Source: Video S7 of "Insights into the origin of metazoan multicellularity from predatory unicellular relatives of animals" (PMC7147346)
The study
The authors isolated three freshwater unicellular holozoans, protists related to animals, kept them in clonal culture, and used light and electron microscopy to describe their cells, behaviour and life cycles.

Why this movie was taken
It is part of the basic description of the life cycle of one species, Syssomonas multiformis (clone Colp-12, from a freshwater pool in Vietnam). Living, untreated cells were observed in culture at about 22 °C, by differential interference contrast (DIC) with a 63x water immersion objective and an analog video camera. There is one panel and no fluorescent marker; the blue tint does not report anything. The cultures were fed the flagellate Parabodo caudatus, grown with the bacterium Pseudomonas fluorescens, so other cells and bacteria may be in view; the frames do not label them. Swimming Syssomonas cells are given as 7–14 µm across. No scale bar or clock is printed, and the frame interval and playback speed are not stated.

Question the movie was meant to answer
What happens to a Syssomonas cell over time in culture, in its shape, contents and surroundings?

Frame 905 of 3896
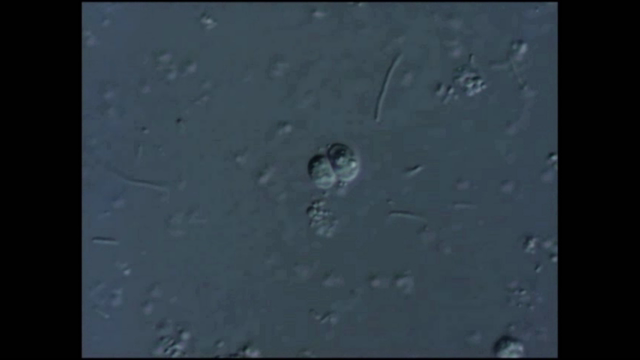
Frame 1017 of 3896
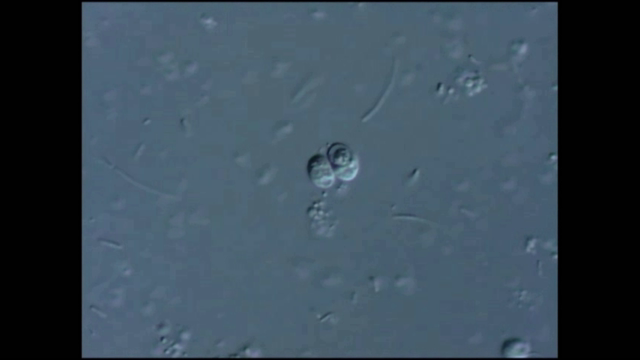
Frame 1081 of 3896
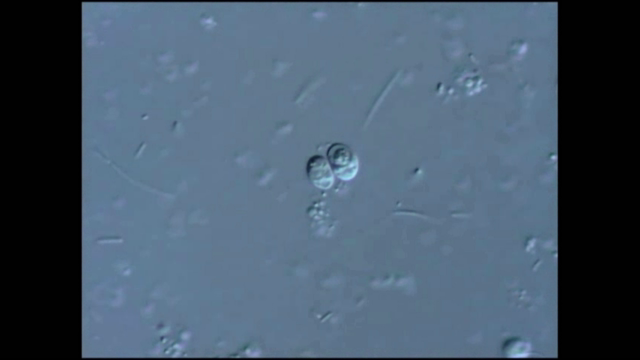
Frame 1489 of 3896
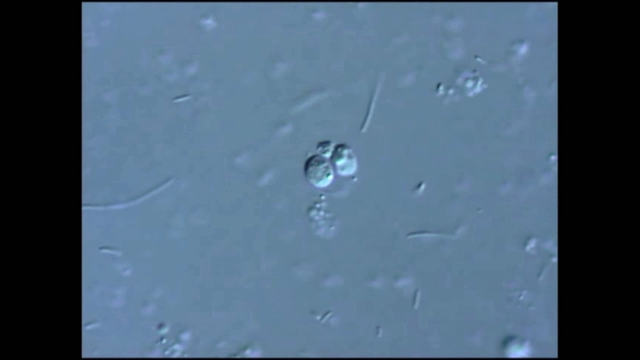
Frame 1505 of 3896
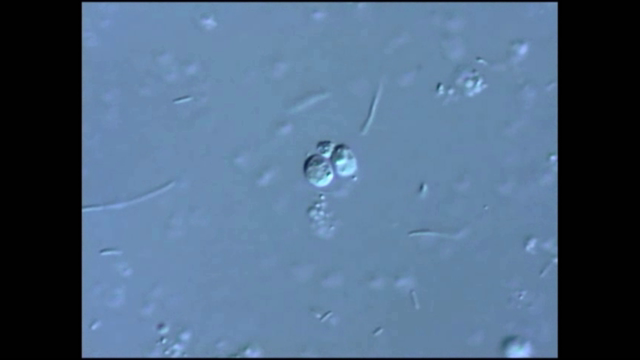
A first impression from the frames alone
Expulsion of the vacuole body coincides with the first clear sign of a raised envelope, so egestion may help inflate the division cyst. Seen: until frame 1111 the daughters fill a compact outline and no separate arc is visible. At 1222 the body is loosening at the upper end of the right daughter. At 1334 a small separate body lies in the notch and a thin arc with clear space appears below the cells, persisting at 1489-1505. Inference: material discharged with the body (vacuole fluid, enzymes, osmolytes) could draw water under the envelope and lift it from the cells. This resembles in outline the way secretion lifts egg coats in some animals, without implying homology. The expulsion would then make room for hatching as well as remove waste. The simpler explanation is that daughter rounding and refocusing merely reveal an existing wall, with the coincidence accidental.

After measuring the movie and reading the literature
Daughter cell shrinks from an existing coat
In the one dividing Syssomonas pair filmed, a daughter drops a ball of food waste about when a thin surrounding coat becomes easy to see, but the coat and a gap inside it were already there, and the gap then widens mainly because the daughter draws back.

This rests on one expulsion in one pair (1 of 1). No second division cyst was seen in the frames sampled from four other movies. The tests that would settle cause, a labelled coat, changed osmolarity and daughter volumes, cannot be run here.

Two Syssomonas daughters lie pressed together, the right one holding a vacuole with granular content. The first reader saw this body thrown out at about the time a thin arc appears under the pair, and proposed that the discharge helps to inflate the envelope.

The expulsion is real. The vacuole starts to shift at frame 1121, breaks up between 1191 and 1219, and lies separate from about 1254. Background change shows no sign of a cut at 1121. The crisp arc after 1254 is real too.

The claimed coincidence fails the test the reader set: a gap and a rim are present at similar focus before 1121. At 1086-1116 the gap along an 85° ray is 7.8 px, where 3 px is 1 µm. In averaged frames the outer rim from 50° to 90° changes by -0.7 to +0.8 px between just before and just after the expulsion (5 of 5 rays), with no consistent step. The right daughter's lower edge meanwhile retreats, from 15.7 to 13.9 and then 13.0 px.

Some measurements go the other way. The rim is not strictly still: at 50° it creeps from 25.2 px at 300-450 to 28.0 before rupture, then to 28.8, and it is farther out again by 1506-1600. A granule outside the left daughter also drifts outward before and after. A first analysis showed the edge at 65° jumping from 16.0 to 19.3 px, as a lift would; averaging showed a faint rim already there at 40-50°, which brightened later. Focus steps between 1191 and 1352, and a blurred frame 1334, add to the sudden appearance. The final opening just before rupture may belong to the expulsion itself.

My reading is that a coat already present, slowly moving outward throughout, is uncovered as the daughters round up and the right one draws back. That the early haze is the coat, and that the retreat follows from lost vacuole volume, are inferences. A lift out of the focal plane is not excluded.

The paper leaves open whether this is simple division or the end of division in a cyst, and shows vacuole exocytosis, a vacuole-bearing cyst and the cyst envelope separately. Only their order in this pair is additional. Colpoda, whose swelling internal vacuole breaks the cyst wall, is a different mechanism. The inflation idea is not supported.

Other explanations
1. Egested material draws in water and lifts the coat. For: slow outward shift of about 0.6-1 px after rupture on some rays, more by 1506-1600; apparent jump at 65°. Against: similar or larger creep before rupture (50°: 25.2 to 28.0); no step; rim already present. A lift out of plane is not excluded. About 10%.
2. Refocusing and brightening alone. For: focus steps at 1191-1352; the 40° edge jumps only at the higher contrast threshold. Against: the cell edge truly retreats at similar focus. About 10%.
3. The early haze is only defocused granules and the coat was tight on the cells. For: granules lie there. Against: by 1150-1186 the rim also appears at 40-50°, with a second arc at the upper left. About 5%.

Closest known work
PMC7147346 (opened), nearest: same species, showing food vacuole exocytosis, a cyst with a food vacuole and the cyst envelope separately. Left as new: only their order in 1 pair (waste dropped inside the coat after division and before hatching). PMC4070682 (opened): Colpoda excystment vacuole swells by active water uptake and ruptures the cyst wall; shares the water-and-cyst theme, but the vacuole stays in the cell and no waste is expelled. PMC8891572 (opened at search terms only): ciliate cyst review, no passage on egestion found. PMC11279546 (opened at search terms only): Colpodella encysts with its food vacuole after feeding on Parabodo, then divides; no egestion-driven lift in those passages. PMC13731103 (not opened, abstract opening only): Vorticella contractile vacuole discharge during release from the cyst. Searches covered PMC titles and abstracts only.

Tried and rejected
Segmentation of the pair failed or gave noisy areas, 1483-1888 px, so no volume claim. Vertical cell-edge thresholds before frame 960 jump because granules merge with the cell. Outer edges at 100-120° in a check are contaminated by the granule and debris and are not used; 0-30° follows the cell or background. A splice at 1114-1121: background change stays 0.053 while the cell change rises 0.085 to 0.174, so no sign of a cut. The earlier idea that the coat is fully static was dropped after a check. Circle fits were not made; too little arc is visible.

